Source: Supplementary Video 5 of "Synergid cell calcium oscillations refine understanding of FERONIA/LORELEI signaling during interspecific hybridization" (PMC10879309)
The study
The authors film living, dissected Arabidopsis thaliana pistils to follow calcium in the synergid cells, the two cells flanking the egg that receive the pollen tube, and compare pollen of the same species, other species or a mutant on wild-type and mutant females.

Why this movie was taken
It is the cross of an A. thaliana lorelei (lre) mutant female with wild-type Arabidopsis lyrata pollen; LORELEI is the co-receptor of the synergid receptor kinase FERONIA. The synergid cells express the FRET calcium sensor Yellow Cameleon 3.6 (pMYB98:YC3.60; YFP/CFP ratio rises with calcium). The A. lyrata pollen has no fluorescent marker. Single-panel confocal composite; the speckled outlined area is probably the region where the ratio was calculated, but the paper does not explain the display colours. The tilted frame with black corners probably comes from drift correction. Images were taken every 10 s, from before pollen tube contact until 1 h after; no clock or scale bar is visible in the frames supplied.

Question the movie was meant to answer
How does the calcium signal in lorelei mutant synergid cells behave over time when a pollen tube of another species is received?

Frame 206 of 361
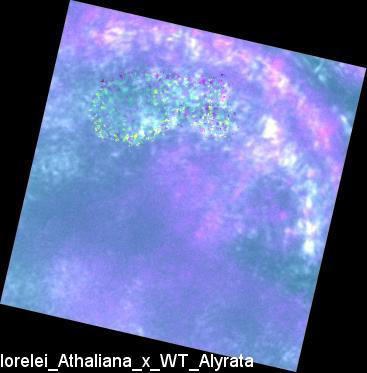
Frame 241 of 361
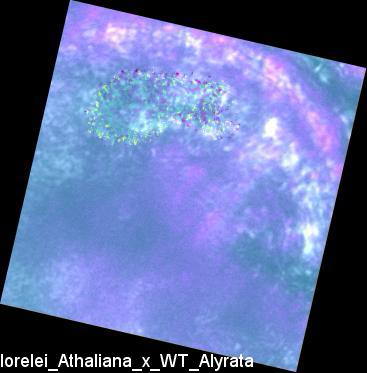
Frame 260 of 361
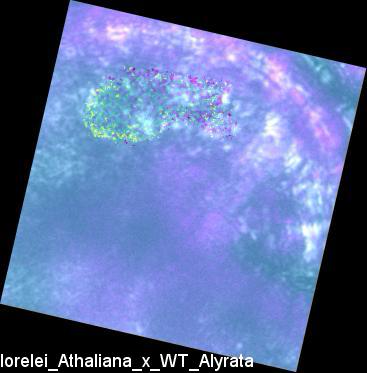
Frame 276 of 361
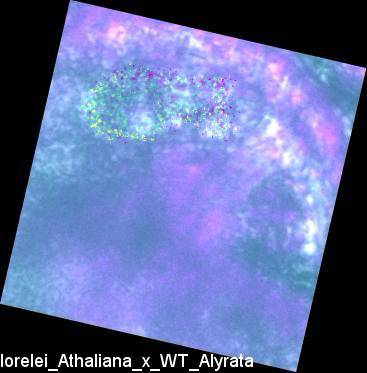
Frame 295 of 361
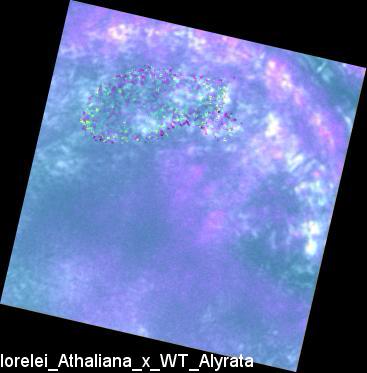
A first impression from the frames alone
Late high-ratio crescents form at the end opposite the presumed filiform apparatus. Near-solid high-ratio crescents recur at about frames 228, 252, 273-274 and 280, building and clearing within tens of seconds while nearby tissue stays still. Same-species signals are known to start at the micropylar pole and spread chalazally, but no front crossing the neck is resolved here. This could be a separate calcium source at the chalazal side, perhaps peripheral cytoplasm around a vacuole or the contact face with the egg or central cell, that still works without LORELEI. Mechanical stimulation by a tube growing past is another guess. A CFP/YFP offset may exaggerate the rim, but a static offset does not predict transients.

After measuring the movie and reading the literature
Late calcium flashes at synergids' far end
In one ovule of a fertility mutant given another species' pollen, the cells that receive the pollen tube probably flashed with calcium 38-47 minutes into the movie, and three of five late bursts were confined to the end away from where the (invisible) tube is presumed to arrive.

Three limits come first. Raw CFP and YFP cannot be recovered from this movie, the A. lyrata tube is unlabelled so the arrival end is inferred, and each cross is one ovule.

Synergid cells flash with calcium while they receive a pollen tube, and weakly without LORELEI. The first reader saw late crescents at the rounded end of a lorelei synergid. The flashes are there. Of five bursts lasting at least two frames, three are confined to that end (227-231, 274-275, 279-282), one is stronger there but involves both ends (248-256), and one is stronger at the opposite end (262-264). Residual drift is at most 0.18 pixel and uncorrelated with the signal. The burst at 274-275 is the least secure, lying near a small shift and a tissue step.

Two measurements go against the first description. The rim is not alone: the interior rises in step and 81-89% of lobe pixels rise. The increment follows the resting pattern (r 0.49-0.64), so crescent shape partly reflects how the ratio weights cell edges. Wild-type synergids show similar crescents, at the end touching the labelled tube.

Other movies give limited support. Multi-frame bursts confined to the left end are 5 of 22 in wild type with A. lyrata and 3 of 5 in feronia with A. lyrata, but in feronia they come before the right-end burst, the opposite order. They are 0 of 3 in lorelei with O. pumila. In wild type with A. thaliana they are 0 of 2, or 0 of 15 with single frames counted. Lorelei with A. thaliana gives 1 of 6, and 9 of 22 with single frames; by eye it is patchy rim noise, so single-frame counts are not specific. Since wild type shows far-end bursts too, nothing here ties them to the absence of LORELEI, and a separate chalazal calcium source is not supported.

The paper plots these transients. Six peaks in Fig. 3A (lorelei, A. lyrata) match movie peaks within about 0.2 minute. The text calls them attenuated and does not discuss their position. Supplementary Fig. 2B, with the other replicates, was not available. Fig. 5 covers wild-type synergids only.

My reading, about 60%: residual calcium transients, late and biased to the presumed chalazal half in this one ovule, with the display exaggerating the crescents. Two overlapping synergids firing separately is the main rival. Tube overgrowth as cause is untested; the outline grows continuously, untimed to the bursts. The earlier papers most likely to describe where transients start could not be opened. Labelled A. lyrata pollen, raw channels and 3D imaging would decide.

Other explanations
1. Two overlapping synergids firing separately, one dominating each lobe (0.18). For: each end can fire alone or nearly so (228, 280 against 264); the paper says the cells overlie one another in most ovules (seven of ten in its WT set). Against: the authors' left and right traces both show the late peaks, though those ROIs may mix cells. Not separable in one plane.
2. Whole-cell rise made into a far-end crescent by edge weighting or channel offset (0.13). For: correlation with resting pattern, 248-256 involves both ends. Against: 3 of 5 bursts leave the opposite third at or below 1.3 noise units.
3. Separate LORELEI-independent chalazal calcium source (0.05). For: left-end-only bursts in fer x A. lyrata, 3 of 5. Against: also 5 of 22 in WT x A. lyrata, so absence of LRE is not what marks them. No direct test.
4. Drift, misregistration or focus (0.04). For: small shift at 274 and tissue step at 276. Against: correlation -0.06, no such shift at 226-230, surroundings do not flash.

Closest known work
Nearest opened: PMC10879309 (source). Same: the recording and the timing of these transients, plotted in Fig. 3A; its Fig. 2E shows the same-species tube-end crescents. What is left as new is only the place: 3 of 5 late bursts confined to the end opposite the presumed arrival side, in one ovule. PMC4412406 (keyword read): no passage on synergid calcium, only a citation of Ngo et al. 2014. PMC11169409 (keyword read): no match for calcium or chalazal. Denninger et al. 2014 (PMC4143946) is not in the collection; Ngo et al. 2014 and Iwano et al. 2012 were not found. These are the papers most likely to describe where transients start, so novelty against them is unchecked.

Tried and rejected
Drift as general cause (correlation -0.06), not fully excluded for 274-275. Rim-only signal (interior rises). Travelling front: lag correlation broad and flat, 0.10-0.25, so no direction resolved at 10 s; only at 227-228 does the lower flank lead. Late shift to the far end as a general A. lyrata feature: rejected, fer has the opposite order. lre x A. thaliana as a clean negative: rejected, 22 single-frame-inclusive hits including 9 left-only, 1 of 6 left-only with the two-frame filter and 2 of 8 left-only at threshold 8; the frames show patchy noise around the whole rim, so the single-frame detector is not specific in noisy movies. This weakens all single-frame counts. Two-frame filter: costs sensitivity in WT x A. thaliana (15 to 2 events). CFP/YFP unmixing: not possible.

